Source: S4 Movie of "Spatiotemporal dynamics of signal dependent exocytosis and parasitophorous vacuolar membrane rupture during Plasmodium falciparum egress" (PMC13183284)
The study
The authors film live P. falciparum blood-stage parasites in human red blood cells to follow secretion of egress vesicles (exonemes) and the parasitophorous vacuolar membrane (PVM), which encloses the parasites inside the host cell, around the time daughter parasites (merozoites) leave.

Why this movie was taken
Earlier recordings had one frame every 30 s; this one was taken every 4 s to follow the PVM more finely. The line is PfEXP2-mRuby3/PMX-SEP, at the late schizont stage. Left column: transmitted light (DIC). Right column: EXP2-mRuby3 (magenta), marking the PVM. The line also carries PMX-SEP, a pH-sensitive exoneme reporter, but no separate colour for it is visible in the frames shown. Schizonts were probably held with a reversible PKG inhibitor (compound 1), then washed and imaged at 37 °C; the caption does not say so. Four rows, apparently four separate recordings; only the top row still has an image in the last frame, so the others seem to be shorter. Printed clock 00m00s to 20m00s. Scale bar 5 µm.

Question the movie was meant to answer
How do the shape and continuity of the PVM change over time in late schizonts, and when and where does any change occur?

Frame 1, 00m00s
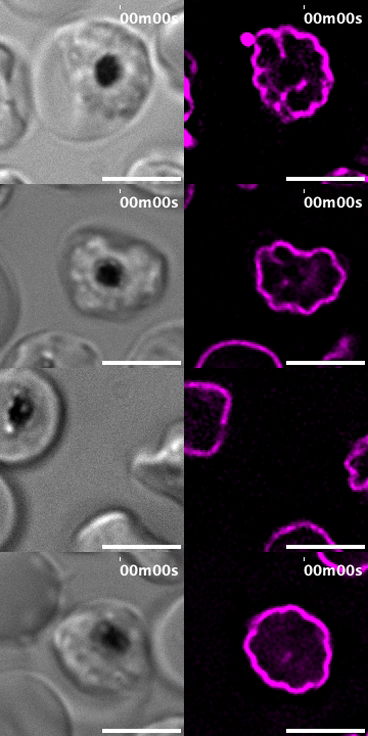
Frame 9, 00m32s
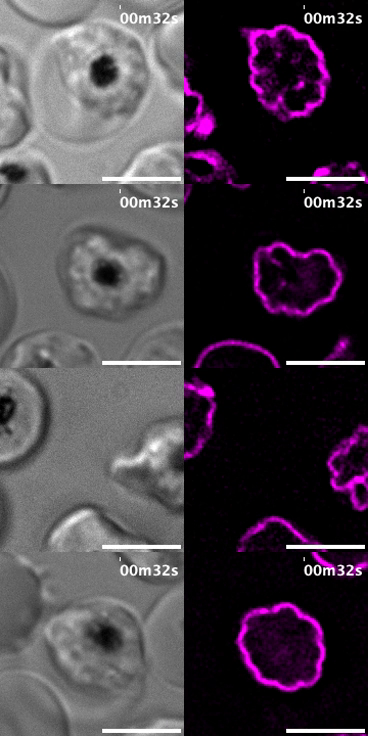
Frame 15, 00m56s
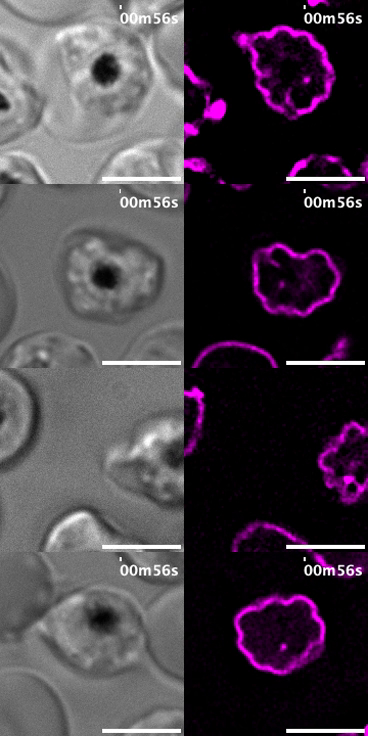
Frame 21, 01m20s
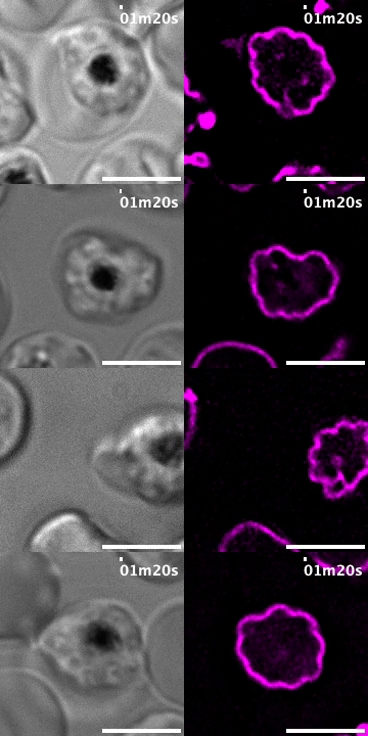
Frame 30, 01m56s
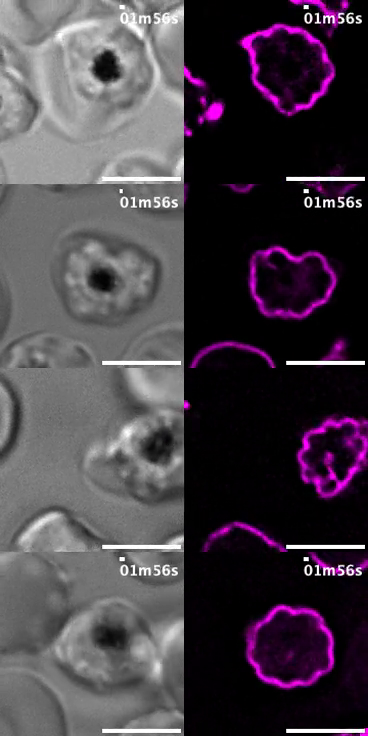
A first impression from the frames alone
Closed PVMs lose scallops and inward folds for minutes, then open mainly at one site within about one 4 s step. Frames: while EXP2 is still continuous, all four outlines become smoother. The top and bottom are nearly circular before opening (frames 75-76 and 135-136). The third (frames 92-93) and second (frames 93-94) open while less fully rounded. The notes' convexity estimates rise in all four, with no consistent increase in size. Inference: a preparatory step, such as loss of PVM-merozoite contacts, a change in vacuolar contents or osmotic pressure, or cleavage of a scaffold, releases stored folds before a local tear. Rounding before rupture is reported elsewhere. What is worth a second look is how long it lasts, that complete rounding is not required, and where exoneme discharge falls in it.

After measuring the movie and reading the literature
Malaria vacuole rounds up, then tears open
Before malaria parasites escape, the bumpy membrane bag around them smooths over roughly one to three minutes and then gapes open at one place within a few seconds, a sequence that this paper and earlier ones already describe.

What cannot be tested comes first: each movie shows one widefield plane, without exoneme signal at 4 s. Volume, out-of-plane rotation, membrane tension and the timing of discharge are therefore open.

Each schizont sits in a vacuole whose membrane (the PVM) is bright with EXP2. The first reader said that closed PVMs lose scallops and folds for minutes and then open at one site within one 4 s step, sometimes before they are round.

The order is real. In 4 of 4 cells the gap is absent in one frame and present in the next, and in 4 of 4 the outline smooths beforehand, scallop amplitude ending at 0.005, 0.019, 0.026 and 0.006 from 0.034, 0.038, 0.044 and 0.027. Two of four, rows 2 and 3, open while lobed. An earlier tracing made those two look rounder, but it clipped the signal.

Several measurements went against the reader. The later half of the smoothing falls in the last 84-164 s, and row 4 and three cells of S3 and S5 roughen first. The section shrinks in 2 of 4 cells and is unchanged in 2. In S3 and S5 all six cells round before opening, so opening without ever rounding is 2 of 10.

I then tested whether the membrane slackens as it opens. The surviving arc loses its circular shape in the frame of the visible gap in 7 of 10 cells and 8-90 s earlier in 2. In main row 3 it does the opposite and becomes rounder. A taut sealed membrane that goes slack when breached would fit nine, if some breaches lie out of plane, but that is inference.

The main story is already in print. The source paper reports irregular, round, then single-site rupture, 26 s after rounding at 2 s sampling (Fig 4; Fig 8), and appears to use row 4 as its example. The nearest earlier paper that I opened, PMC11731718, timed rounding-up at 106 s, called it free of swelling, and saw it in about 78 % of egressing controls. It also reports rounded vacuoles in PKG-blocked cells, which argues against PKG-driven discharge as the cause of rounding, although the source paper describes its own PKG-blocked PVMs as irregular (Fig 2; S1 caption).

What is left is small: outline curves for ten cells, two that open unrounded against the wording that rupture always follows rounding, and a loss of roundness around opening. Fast z-stacks aligned to the tear would settle these.

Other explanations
1) Rotation or focus drift. For: one widefield plane; row 4 moves and rotates; fold loss and area fall could be drift. Against: same order in 10 of 10 cells, row 2 hardly moves. About 10 % as main cause; a z-stack is needed and is not available.
2) Osmotic swelling. For: circular shape, roundness lost around opening in 9 of 10. Against: section area never rises by more than 2 % (4 of 4); published volumetry refutes swelling, as summarised in PMC11731718. About 10 %.
3) Bleaching or display scaling. For: ring signal falls in rows 1 and 4. Against: shape is read on the ridge; row 2 changes at flat brightness. Under 5 %.
4) PKG-driven discharge or scaffold cleavage causes smoothing. Against: schizonts in the PKG inhibitor compound 2 are reported to arrest rounded (59.6 %), so rounding alone does not commit to rupture. For: in the source paper's own +C1 and ML10 panels (Figs 2B, 5C) the PVM stays closed or patchy, and the S1 caption calls it irregular, so the two papers do not fully agree. About 15 %.

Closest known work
PMC11731718 (Seveno 2025, opened) is nearest: EXP2-tagged PVM; irregular about 12 min, rounding-up 106 +/- 17 s, then rupture; no swelling; shape change in 77.8 % of egressing controls, so rounding was already not universal; blocked by BAPTA, not by compound 2. Left as new: per-cell outline curves, and loss of roundness at or just before the visible gap. PMC3564835 (Glushakova 2013, opened): calcium-dependent pre-egress change, 6.8 +/- 0.6 min, then read as swelling. Glushakova et al. 2018: NOT opened, known only through; its rounding and volumetry may cover more. PMC13183284: source, opened.

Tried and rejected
Threshold masks lost row 1 in the middle and include the bleb. First ridge version clipped intensity and under-read rows 2 and 3. A check returned a plot without numbers; repeated in a check. S1 traces fail on drifting or dim cells, not used as control. Arc test in a check failed on S5 cells 1 and 3 (overlays off the membrane), redone; S5 cell 1 after its opening frame is still poorly traced, so only its first step is used. Arc test does not correct for rotation. The claim that slackening coincides with the tear was narrowed after 3 of 10 cells disagreed. Tear site at a last fold or bleb (rows 1, 3): seen by eye, not tested. Volume, SEP timing and SUB1 or PMX loss: not testable with these files.

